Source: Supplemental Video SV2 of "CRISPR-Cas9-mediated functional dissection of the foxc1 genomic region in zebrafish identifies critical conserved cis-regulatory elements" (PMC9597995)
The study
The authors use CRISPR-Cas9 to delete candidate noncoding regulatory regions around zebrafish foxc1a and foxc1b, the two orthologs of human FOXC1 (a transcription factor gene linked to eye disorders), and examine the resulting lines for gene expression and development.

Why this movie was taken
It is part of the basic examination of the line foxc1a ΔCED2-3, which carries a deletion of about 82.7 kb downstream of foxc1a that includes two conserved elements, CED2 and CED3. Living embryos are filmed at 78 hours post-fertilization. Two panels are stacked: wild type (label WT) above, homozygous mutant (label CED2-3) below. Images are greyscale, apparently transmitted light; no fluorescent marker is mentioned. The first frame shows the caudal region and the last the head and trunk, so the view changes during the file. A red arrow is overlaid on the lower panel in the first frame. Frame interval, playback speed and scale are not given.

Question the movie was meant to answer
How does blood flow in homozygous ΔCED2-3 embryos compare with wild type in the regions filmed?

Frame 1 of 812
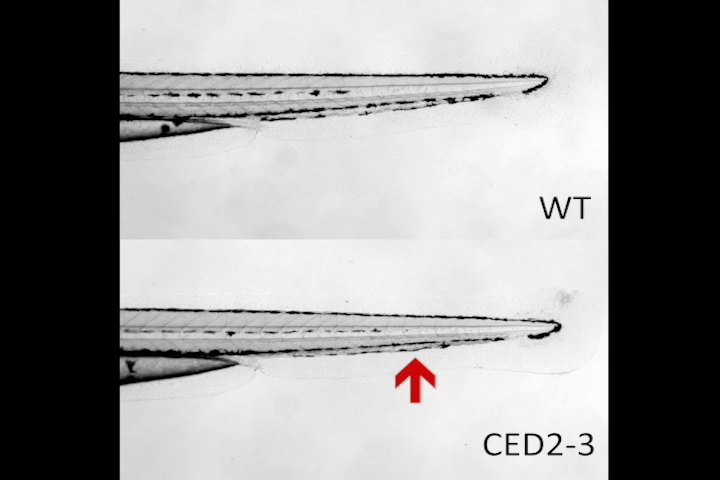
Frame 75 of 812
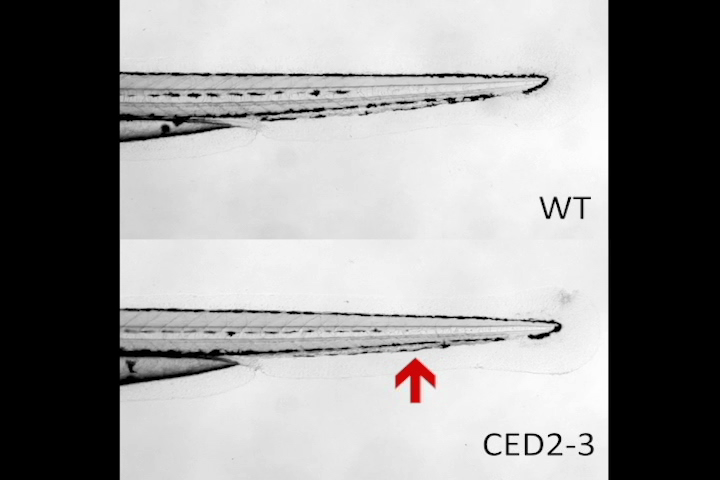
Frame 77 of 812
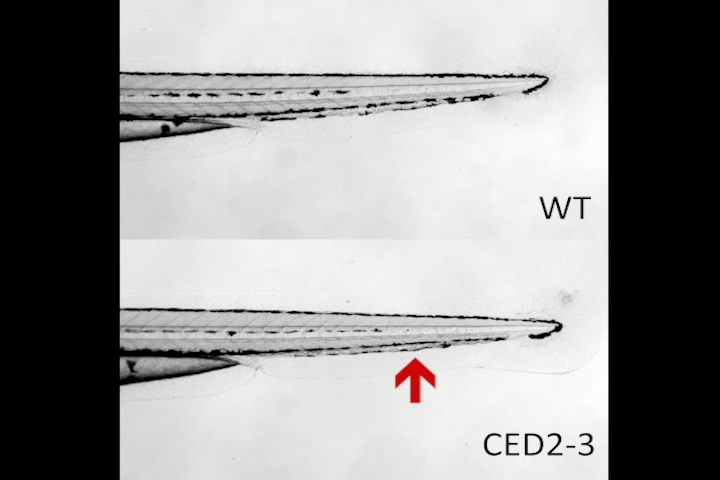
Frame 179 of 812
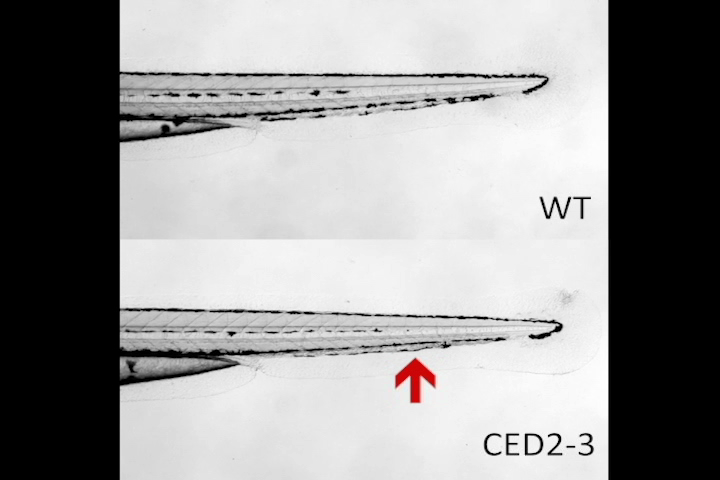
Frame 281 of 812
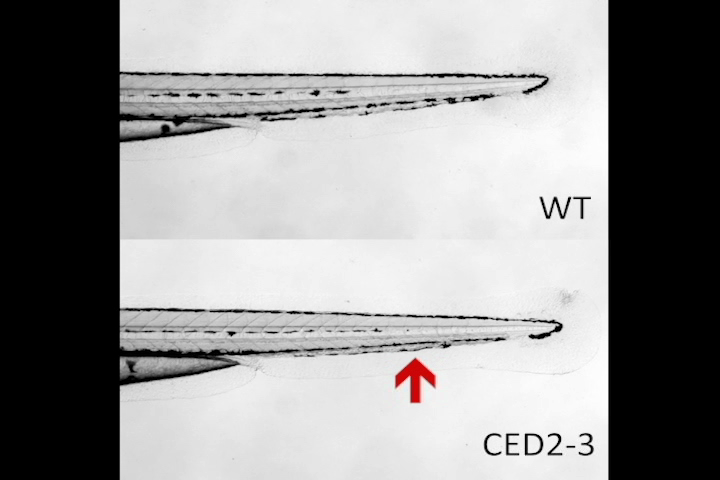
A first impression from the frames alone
Mutant venous blood moves at under half the wild-type pace, but its heart rate is only about 15% lower. The notes followed erythrocyte patterns frame to frame. The mutant's pattern advances about 40-45% as far per frame as the wild type's in the caudal vein, and the heart cycle lasts about 13.6 frames against 11.5. From these figures, venous advance per heartbeat is only about half the wild type's. By conservation of flow (established), this needs a smaller stroke volume, a total venous cross-section about twice as large, or another return route. The venous stream is about as broad in side view, so extra cross-section would have to lie in depth or in parallel channels. The choice among these is inference. Anesthetic depth, temperature, magnification and recording rate are rivals, with one fish per genotype.

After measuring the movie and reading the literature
Mutant blood returns slowly despite near-normal heartbeat
In one zebrafish embryo lacking DNA switches near foxc1a, blood in the main tail and trunk veins moved about 35-55% as fast as in the single normal embryo filmed although its heart beat only about 15% slower, a pattern that weaker pumping (from the mutation or from anesthetic) could explain.

What cannot be tested comes first. This movie gives no stroke volume, vein depth or matched siblings, and the wild type is a single recording used in both SV1 and SV2. The finding is one CED2-3 embryo against one wild type, with one related CED1-3 embryo against the same wild type.

Within those limits the observation is real. In the CED2-3 embryo the red-cell pattern in the caudal vein near the vent moves at 0.54 of wild type (0.50-0.57), and in the cardinal vein over the yolk extension at 0.39 (0.37-0.40). In the later head-and-trunk section, where the heart can be timed, the trunk vein runs at 0.36 (0.34-0.39) while the heart period is 13.6 frames against 11.5, a rate only 15% lower. Venous travel per beat is about 0.63 of wild type in the tail and 0.43-0.46 in the trunk. 'Under half' therefore fits the trunk, not the caudal vein near the vent.

Artefacts do not explain it. Both panels carry the same pattern of repeated images, correlation peaks are one-sided, a simulated stream sampled alike gave the right speeds, and a playback change would scale heart and blood together.

The CED1-3 embryo also shows slow venous blood with a heart only about 5% slower, so 2 of 2 mutant embryos agree. But its slowing is tail-biased: 0.17 in the tail, 0.50 in the trunk.

The interpretation is partly supported. CED2-3 streams are no wider (3.5 against 3.7 px caudal, 3.8 against 3.6 trunk) and the resolvable aortic component is slower too (0.69), which favours less blood per beat. Foxc1a nulls have thin myocardium and outflow and valve defects and lose circulation from 72 hpf. Against this, the aorta slows less than the trunk vein, CED1-3 is uneven along the body, and Fig 3 notes no obvious morphological change at 3 dpf. Vessel remodelling therefore stays open, and so does anesthesia: tricaine alone lowers stroke volume and cell velocity while heart rate hardly changes, and I found no filming conditions in the Methods.

The paper already reports 'mildly reduced blood flow in the caudal region'. In the passages, figures and supplement text I saw, it gives no speed, no heart rate and no trunk measurement. What remains new is a modest measurement from single fish, of a kind of dissociation already known. Siblings filmed at high speed under one anesthetic dose, with ventricular volume and vein depth, would settle it.

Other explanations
1. Anesthetic, temperature or ordinary fish-to-fish variation, about 30%. For: tricaine lowers stroke volume and cell velocity over doses that barely change heart rate (PMC1955438), the same signature; I found no filming conditions in the Methods; the only control is one recording used twice, so normal spread is unknown and one fast wild type would affect both comparisons. Against: two mutant lines agree, and the authors describe the defect as a feature of the lines.

2. Vascular change (deeper or parallel veins, higher resistance, shunting before the tail), about 20%. For: speed rises 1.9-fold from caudal to cardinal vein in WT but 1.4-fold in CED2-3; CED1-3 shows strongly tail-biased slowing with a wider caudal stream (4.6 against 3.6 px); eye vessels are malformed in CED1-3. Against: no lateral widening in CED2-3; depth unseen.

3. Different recording/playback rate or magnification, under 5%. Against: matching repeat patterns and new-image fractions, similar body length, and a common rate change would scale heart and blood together within the head clip.

4. Aliasing or compression, under 3%. Against: one-sided peaks and synthetic control.

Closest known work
- PMC9597995 (source, opened): nearest. Qualitative caudal flow reduction in both lines. New here: size of the drop, its presence in the trunk, and the comparison with heart rate, in one fish per line.
- PMC1955438 (opened, passages): laser-scanning velocimetry; tricaine lowers stroke volume and velocity with little heart-rate change. Same dissociation, drug as cause.
- PMC7912076 (opened, passages): foxc1a nulls show blood flow only until 72 hpf, pericardial edema in 86% and looping defects. Same gene and direction, more severe, no speed-to-rate comparison in the passages read.
- PMC8472202 (opened, passages; review): myocardium, outflow and valve defects in foxc1a mutants. Likely cause; no flow speed in passages read.
- PMC8318303, PMC8564058 (search abstracts only): caudal vein shape and flow are linked; not foxc1a fish.
The foxc1 knockout paper cited as reference 26 did not come up in the search and was not read; it may report cardiac function.

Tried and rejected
- Kymographs: slow streaks visible in mutant, unclear in WT, not used for numbers.
- Brightness-threshold deduplication left equal shifts at lag 1 and 2; replaced by correlation-based removal.
- First heart detection failed on missing values; fixed.
- Beat rate from tail pulsation failed: the 10-frame peak is the repeat pattern. So the heart was timed only in the head clip.
- Eye size as scale check failed: merged with pigment.
- Tested a wider CED2-3 vein: not found. An earlier eye reading of about 4.5 and 5 px was replaced by the fit.
- Tested SV1 wild type as a second control: it is the same recording.
- SV1 mutant aorta too uncertain (0.5-5.4); its trunk vein in the tail clip poor (3.8-8.4), so the head-clip value is used.
- Ventricular volume not attempted: heart a few tens of pixels wide, 3-4 source images per beat.

